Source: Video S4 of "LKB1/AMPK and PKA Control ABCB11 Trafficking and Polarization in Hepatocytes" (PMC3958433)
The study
The authors culture primary hepatocytes from control and liver-specific LKB1 knockout mice between collagen layers, and use live imaging, photobleaching and particle tracking to ask whether the kinase LKB1 plays a part in the traffic of ABCB11 to the canalicular (apical) membrane, which borders the bile canaliculi.

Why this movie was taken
It is the untreated LKB1 knockout member of a set of three; the others show control cells and knockout cells given a cAMP analogue. Cells were transduced with adenovirus carrying ABCB11-YFP, the only marker, shown in grey; it labels the canalicular membrane and intracellular vesicles. Gain was set very high to make the vesicles visible, a setting at which the canalicular signal saturates. Spinning disk confocal, maximal projections, single panel, about 5 days after transduction. Playback is 10 times real time; the frame interval is not stated. Scale bar 10 µm.

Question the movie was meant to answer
How do ABCB11-YFP vesicles behave in hepatocytes without LKB1: do they move, how fast, and in what directions relative to the canalicular membrane?

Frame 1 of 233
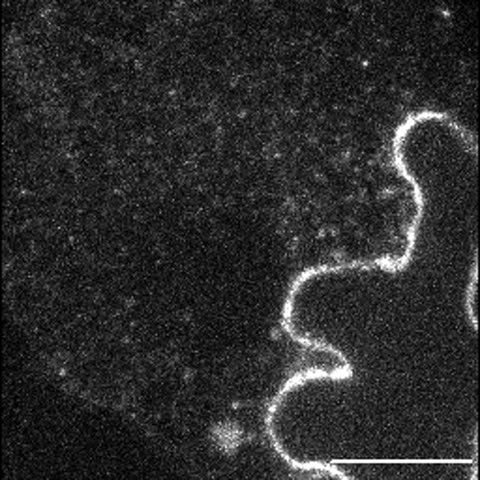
This is an LKB1-deficient hepatocyte facing a bile canaliculus, the channel that neighbouring hepatocytes form from their apical membranes. ABCB11 pumps bile salts across that membrane using ATP. From other work, it cycles between the canalicular membrane and Rab11-positive endosomes, traffic that needs both microtubules and actin (PMC7924332), and mice lacking LKB1 in the liver show polarity defects and cholestasis (PMC4582071). The experiment asks whether ABCB11 vesicles still move, and toward or away from the apical membrane, without it.

At the start, the cell can still concentrate ABCB11 apically: ABCB11-YFP forms a continuous, scalloped line, of which only the brightest stretches saturate. The membrane bows into the cytoplasm in rounded lobes separated by sharp infoldings. The space beyond, about 13 µm across, carries more haze than the area outside the cell, as expected of a dilated lumen roofed by labelled membrane.

An oval zone about 11 µm across beside the middle lobe excludes the label and is probably the nucleus, so the puncta crowd into the cytoplasm between it and the upper apical membrane. ABCB11 also sits in one roughly 2 µm patch near the lowest lobe, possibly clustered endosomes. One frame cannot show which vesicles are moving, and the faintest specks may be noise.

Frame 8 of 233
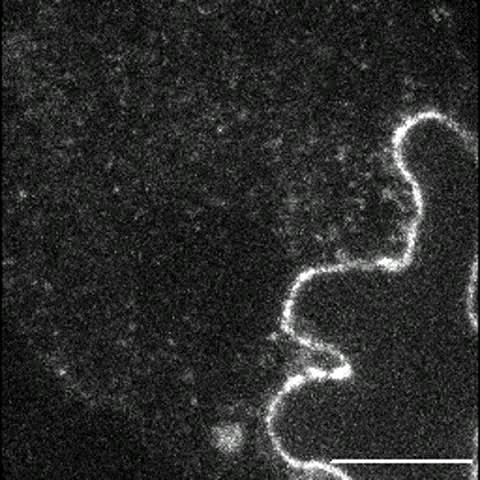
Over this short interval the LKB1-deficient cell keeps much of its ABCB11 in a local subapical pool, with no clear directed run toward or away from the canaliculus. Puncta beside the upper apical membrane change brightness and rearrange slightly but stay within the same zone. A spot against the middle lobe and another at the far cell margin hardly move, so some carriers are probably tethered, or paused on microtubules or cortical actin. The roughly 2 µm patch also stays put, more like a stationary endosomal cluster than a single transport vesicle.

Deeper in the cytoplasm, a few specks appear or fade. They could be carriers moving through the imaged depth, but the noise prevents linking them into tracks. The apical outline is unchanged, so membrane movement is not driving these small shifts. A labelled membrane arc across the dark space favours the lumen interpretation. This brief stretch cannot show whether LKB1 loss prevents long-range transport.

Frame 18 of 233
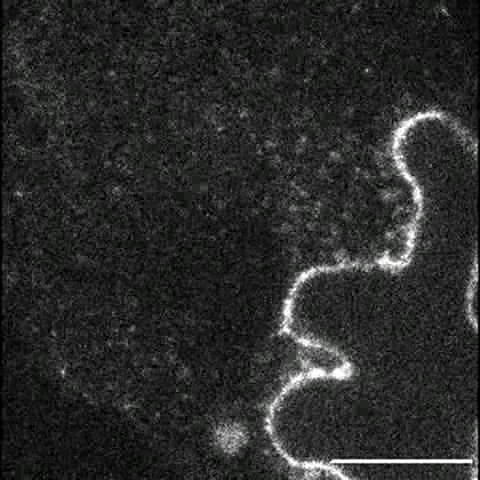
The LKB1-deficient cell appears to deliver one ABCB11 carrier to the canalicular membrane, though fusion is not resolved. A compact punctum had waited about 1 µm from the deep side of the middle lobe. From frame 9 it stretches into a streak pointing at the membrane, bridges the gap by about frame 11, and by frame 18 most of its label lies at the membrane end. A tubular endosome reaching a docking site would do this. From other work, microtubules stop short of the canalicular membrane and hand cargo to pericanalicular actin (PMC4582071), so this last micrometre could be actin-based. The membrane at the contact brightens slightly while neighbouring membrane does not, which favours transfer, but overlap in projection could add the same light.

A second carrier near the upper lobe becomes a short oblique streak, rounds up again, and lies about 0.3 µm farther from the apical membrane than at frame 8. The spot on the roof of the middle lobe, the far-margin spot and the larger patch keep their places. The cell therefore has both stationary carriers and at least one moving toward the membrane over a short distance.

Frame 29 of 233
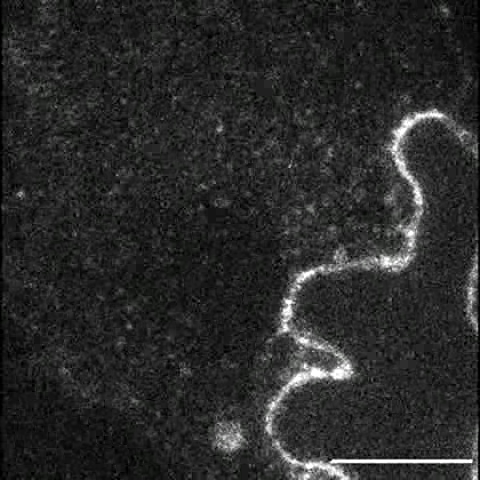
The LKB1-deficient cell completes the apparent transfer at the middle lobe: by about frame 20 the carrier's streak has shortened onto the canalicular membrane, leaving a bright node and only a faint wisp of label. The node is brightest near frame 20, then declines by frame 29. Fusion followed by ABCB11 spreading within the membrane would look like this, but so would a docked carrier slipping in depth.

The carrier near the upper lobe goes the other way. It steps about 0.6 µm farther from the apical membrane between frames 18 and 22, then pauses there, elongated, about 4.5 µm inside. That is short outward movement, possibly a brief motor-driven tug.

Beside the upper apical corner, loose puncta lose definition while a node on the adjoining membrane becomes more distinct. Docking would fit, but no single vesicle can be followed onto it, and a fold could look similar. The spot on the roof of the middle lobe keeps its place, as expected of a tethered carrier or small endosome. Many subapical puncta look fainter, perhaps through depth shifts or bleaching, so dimming alone is not delivery.

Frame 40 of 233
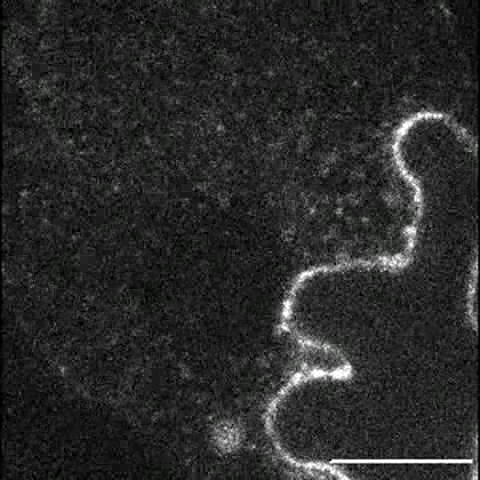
The LKB1-deficient cell now resolves its subapical ABCB11 pool into separate carriers that stay several micrometres short of the membrane. Of three sharp puncta visible beside the upper lobe at the end, one can be followed in nearly the same place from about frame 35. Farther from the canaliculus, some faint specks also recur in place, including one deep in the cytoplasm, so they are probably real carriers paused or tethered rather than noise. Their sharpening may be movement into the imaged depth.

The spot on the middle lobe's roof fades over several frames to a faint trace against the membrane, so its tethering was not permanent. The membrane just beneath it is not saturated here, yet shows no matching gain, so merging leaves no visible mark; drift in depth would explain the fading more simply, though ABCB11 spreading quickly along the membrane could also hide a transfer. The node on the upper apical membrane persists, making a passing carrier less likely but not separating a docked carrier from a fold. The large patch also stays put.

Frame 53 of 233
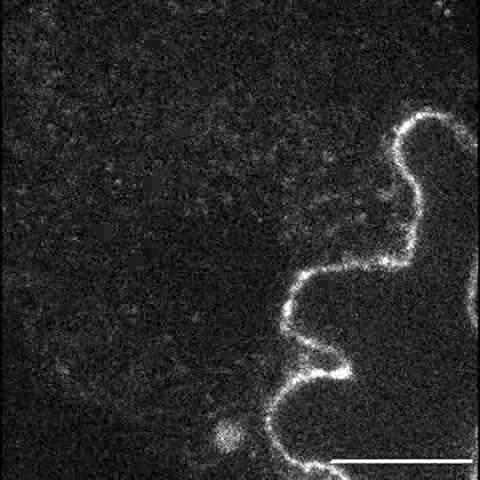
The LKB1-deficient cell keeps one ABCB11 carrier in view beside the upper lobe while its neighbours change. The punctum nearest the membrane among the three sharp ones stays resolved throughout, 3-4 µm inside, and shifts about 0.4 µm deeper by the end. A small endosome tethered, or paused on a microtubule and briefly tugged, would behave this way. The other two blur and give way to spots and short streaks in the same zone, too alike to follow individually.

The node on the upper apical membrane loses definition from about frame 44, leaving diffuse label on its cytoplasmic side. Its peak dims, and saturation is slight there, so the local concentration of ABCB11 really fell or left the imaged depth. That weakens the fixed-fold reading and revises my earlier view that persistence argued against a passing carrier: a docked carrier could have detached, changed shape or fused and spread, though a depth shift would look the same.

A larger cluster about 1 µm from the membrane stays there, probably a tethered endosome. Deeper in the cytoplasm, the paused specks fade, through depth movement or bleaching. The large patch remains in place, so most carriers here move only locally.

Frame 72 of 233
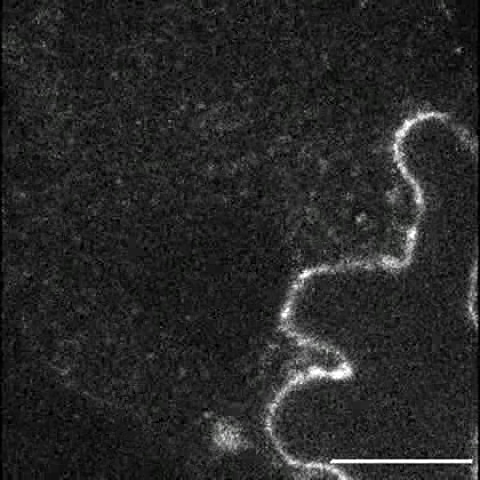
The LKB1-deficient cell holds one ABCB11 carrier still while label regathers on the nearby apical membrane. The sharp punctum 3-4 µm inside the upper lobe, already followed in the last interval, drifts by only a few tenths of a micrometre and varies mainly in brightness, as a tethered or paused small endosome would. The cluster nearer the membrane shifts toward it by perhaps half a micrometre, too little to separate slow movement from a change of shape.

On the membrane just above the apical corner, diffuse label tightens into a distinct node by about frame 63, which then persists. Its peak brightens while neighbouring membrane dims, so ABCB11 has become locally more concentrated or moved into the imaged depth; saturation is too slight to explain it. If this is the same site as before, repeated brightening could mean a preferred docking place, or a membrane fold moving in depth, which revives the fold reading. No carrier is seen arriving.

At the base of the infolding below the middle lobe, a small punctum close to the membrane begins to shift away late in the interval. The large patch stays put and the far-margin spot dims.

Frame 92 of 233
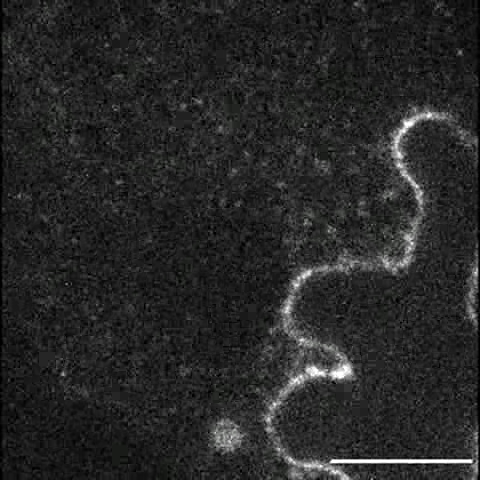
The LKB1-deficient cell lets one ABCB11 carrier move away from the canalicular membrane while another ends its long pause. At the base of the infolding below the middle lobe, a punctum sharpens by frame 75, stretches into a streak pointing away from the membrane at frames 78-80, and label lies about 1 µm farther inside by frame 89. This could be a tubular endosome pulled inward, perhaps newly retrieved from the membrane, although a neighbour entering the imaged depth is hard to exclude once the streak blurs.

The sharp punctum inside the upper lobe keeps its place until about frame 81, then fades and is lost by about frame 93. A fainter spot nearby could be the same carrier shifted, or a different one. The cluster nearer the membrane fades and returns in place, so its earlier small shift was not the start of sustained approach. The node on the upper apical membrane loosens again, so its persistence was temporary; docking and release, fusion and a fold changing depth all still fit.

Several specks become clearer deeper in the cytoplasm and the far-margin spot brightens again, so bleaching alone cannot explain its dimming. The large patch stays put.

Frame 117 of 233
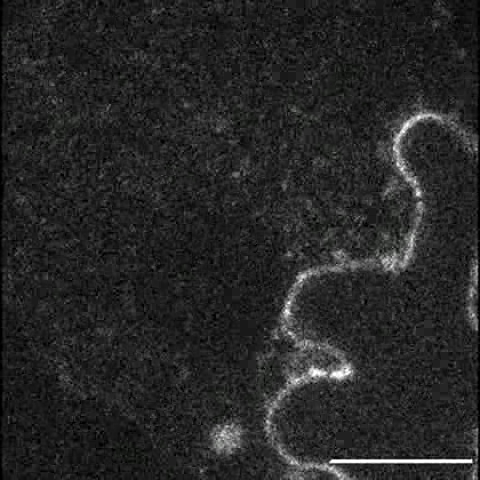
The LKB1-deficient cell releases an ABCB11 carrier from the canalicular membrane into the cytoplasm. At the shoulder of the middle lobe, a small bump stands on the membrane at frames 98-102, detaches as a thin streak by about frame 104, and becomes a compact punctum by frame 109, about 1.7 µm inward of the bump. It then stays there. Endocytic retrieval of ABCB11 into a tubule that rounds up fits this sequence, but a carrier that had been touching the membrane and left it would look the same.

At other sites label gathers at the membrane instead. A small cluster becomes distinct on the roof of the middle lobe by about frame 100 and is still there at the end, close to where the earlier roof spot faded, so this may be a reused holding site. Label in the upper apical corner tightens into a granular group by about frame 105. No carrier can be followed into either, and a depth shift could sharpen both.

A bright punctum also appears within 1-2 µm of the upper membrane at frames 98-107 and fades in place. The cluster above it ends as an oblique streak, probably an endosome changing shape. The large patch stays put.

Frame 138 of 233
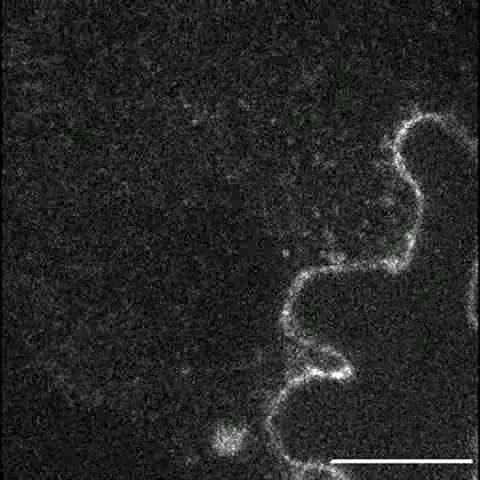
The LKB1-deficient cell keeps some ABCB11 carriers anchored while others shift along the canalicular membrane rather than into it. The clearest anchored one is the punctum that had moved away from the shoulder of the middle lobe; it now barely moves throughout, 1-2 µm from the membrane, and ends sharper, as a tethered or paused endosome would. The roof cluster also persists, supporting a holding site there.

Beside the upper membrane, the oblique streak lengthens parallel to the membrane by about frame 124, and from frame 131 its label lies nearly 1 µm closer to the corner. This could be a tubular endosome drawn along a microtubule or cortical actin, though one carrier fading as its neighbour comes into the imaged depth would look similar.

Puncta farther inside the upper lobe become distinct again, so their earlier thinning was temporary and now argues against net inward movement. The corner label changes shape without a visible arrival. The large patch stays put, and neither a long run nor another contact like that of frames 9-20 is seen.

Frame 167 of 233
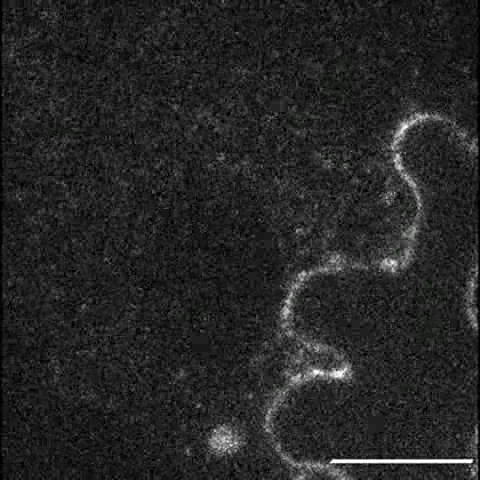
The LKB1-deficient cell keeps two ABCB11 gathering sites on the roof of the middle lobe but loses a carrier that had seemed firmly anchored. The punctum near that lobe's shoulder weakens over a few frames after frame 138 and is gone by frame 142. A carrier released onto a microtubule could leave this quickly, but so could one slipping out of the imaged depth, and no track shows where it went.

Just inside the upper membrane, a faint spot shifts about 0.7 µm away from it between about frames 136 and 143, sharpens, then pauses before fading by about frame 152. It is probably one carrier backing away, though it is dim at the start.

The roof cluster draws into a compact knot by about frame 143 and keeps its place, so this holding site outlasts individual carriers. In the upper apical corner, label again tightens into a node that stands out by the end as the neighbouring roof membrane dims. This recurrence favours a fixed feature, either a favoured docking site or a membrane fold; no carrier is seen arriving. The cluster beside the upper membrane changes shape but stays local, and the large patch remains in place.

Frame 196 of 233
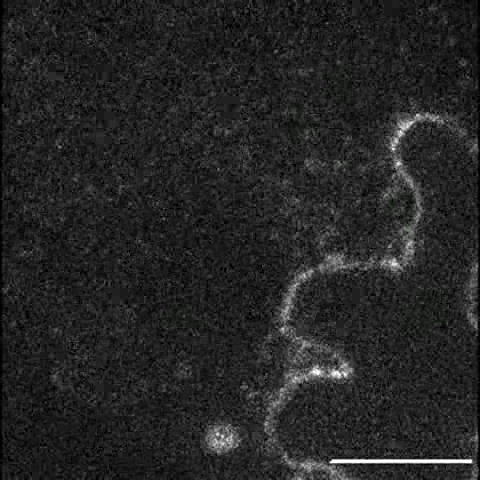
The LKB1-deficient cell brings one ABCB11 structure into apparent contact with the canalicular membrane, though only by changing shape. The cluster beside the upper membrane, a rounded spot nearly 2 µm short of it at the start, elongates from about frame 172 but leaves a dark gap. It becomes diffuse, and from frame 190 an oblique streak about 3 µm long bridges the gap and still does so at the end. A tubular endosome extending on cortical actin or a microtubule would do this. Overlap in projection would look the same, so contact is not proven and fusion is not shown.

The roof cluster rounds into a knob on the cytoplasmic side, then flattens along the membrane by the end, which could be spreading, docking or a depth shift. The corner node sharpens and stands out more as the membrane above it dims, still favouring a fixed site. Faint spots several micrometres inside the upper lobe recur in nearly the same place, suggesting a deeper holding site too. The large patch stays close to its place, and no carrier makes a long run.

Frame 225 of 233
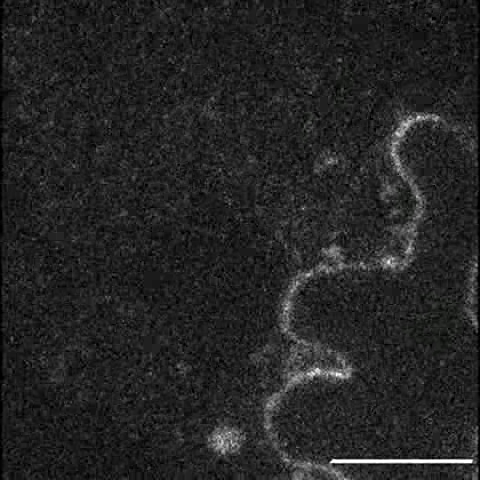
The LKB1-deficient cell keeps reusing its ABCB11 holding sites, and one carrier group that had seemed to be merging with the canalicular membrane stands clear of it again. The roof cluster, flattened at frame 196, is a distinct spot again by frame 206 and ends as a knob reaching about 1 µm into the cytoplasm. That weakens my earlier spreading reading and fits a tethered endosome changing shape or depth, although a new carrier could have replaced the old one.

About 4-5 µm inside the upper lobe, two faint spots at frame 199 give way to a thin streak about 2.5 µm long, clearest at frames 208-217 and lying across the line to the membrane. By frame 220 it has drawn in to a compact cluster about 1.6 µm long. A tubular endosome shortening and rounding up fits best; separate carriers clustering would look similar. This strengthens the case for a deeper holding site.

The cluster beside the upper membrane rounds up by frame 206 and stands short of it, so its contact was not sustained. The corner node and large patch persist. Whether this confinement reflects LKB1 loss needs the control movie.

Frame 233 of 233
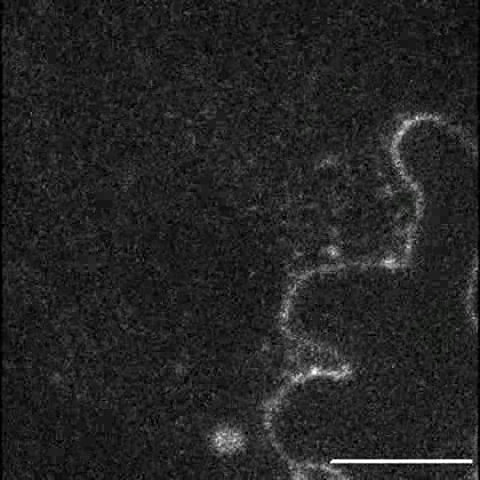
The LKB1-deficient cell ends with its roof carrier separated from the canalicular membrane instead of delivered into it. The broad knob, still joined to the membrane at frame 225, loses its connecting label and becomes a compact spot about 1 µm inside the cytoplasm by frame 232. Its centre barely moves, so a tethered endosome retracting a tubular extension, or an overlapping neighbour leaving the imaged depth, fits better than an outward run. This further weakens my frame 196 spreading and docking readings.

The deeper cluster fades in place, the cluster beside the upper membrane stays short of it, and the corner node and large patch persist.

Across the movie, this cell keeps ABCB11 at the apical membrane and in mostly confined carriers. One carrier appears to join the membrane (frames 9-20), and another leaves it (100-109), each over only 1-2 µm; no long run is seen in either direction. Vesicle speed cannot be calculated without the frame interval. The membrane has dimmed far below saturation by now, so fusion stays unproven because of projection, noise and bleaching, and attributing the confinement to LKB1 loss needs comparison with control cells.

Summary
Hepatocytes export bile salts through ABCB11 at the canalicular membrane. From other work, the pump cycles between Rab11-positive endosomes and that membrane, using microtubules and actin (PMC7924332). This LKB1-deficient cell keeps ABCB11-YFP along a lobed apical membrane whose outline barely changes. The interval is not stated, and about a third of the frames repeat the one before, so times are frame numbers.

- Frames 1-53: a punctum about 1 µm from the middle lobe stretches to the membrane and appears to merge with it (9-20). Another retreats about 1.2 µm from the upper membrane (5-22).
- Frames 53-117: one punctum, in place since about frame 37, lasts to about 81. A carrier at the infolding shifts inward (68-89). A bump on the lobe's shoulder detaches and becomes a punctum about 1.7 µm inside (100-109).
- Frames 117-167: label beside the upper membrane shifts nearly 1 µm along it (124-131); the shoulder punctum vanishes by 142.
- Frames 167-233: a streak seems to touch the upper membrane (190-196) without lasting contact. The roof carrier ends about 1 µm inside.

Membrane signal falls by about 60%, probably largely through bleaching, so later loss of puncta need not mean fewer carriers.

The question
The movie answers partly. Without LKB1, ABCB11 carriers still move, but most that can be followed stay put or shift by less than 2 µm. Movement goes both ways: toward and apparently into the membrane (9-20), away from it (5-22, 68-89, 100-109), and along it (124-131). The outward cases are more numerous, but too few to show a bias. No long run was found.

Speed is not answered: the interval is missing and most puncta cannot be linked. Fast carriers, or those leaving the imaged depth, could be missed. Saturation affects only the brightest membrane early on; projection and noise are what leave fusion unproven. In the companion movies, single puncta can be followed for about 1.7 µm in the control cell and 3 µm in the cAMP-treated knockout. One cell each, with unknown intervals and different brightness, cannot show what LKB1 loss changes.

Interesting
1. ABCB11 seems to enter and leave the membrane through short streaks (frames 9-20, 100-109). These could be tubular endosomes docking or being retrieved. Both sequences are clear; fusion and endocytosis are inferred. Test with a pH-sensitive tag on ABCB11, thin fast volumes, and clathrin or myosin Vb inhibition.

2. Carriers seem to reuse fixed sites: the roof (frames 29, 117, 167, 233) and the corner (29, 167, 233). From other work, transporter cargo passes from microtubules to pericanalicular actin and docks at selected membrane sites (PMC4582071). Recurrence is fairly sure for the roof; the corner may be a membrane fold. Test by co-imaging Rab11, microtubules and actin, then disrupting each filament system.

3. The large patch loses only about 15% of its brightness while the apical membrane dims about 60% (frames 1-233), and it drifts about 0.5 µm away from the membrane. It could be an endosome or vacuole replenished with ABCB11, or contain autofluorescent material. The contrast is clear, its cause uncertain. Test by bleaching the patch, co-labelling Rab11 and LAMP1, and imaging untransduced cells.

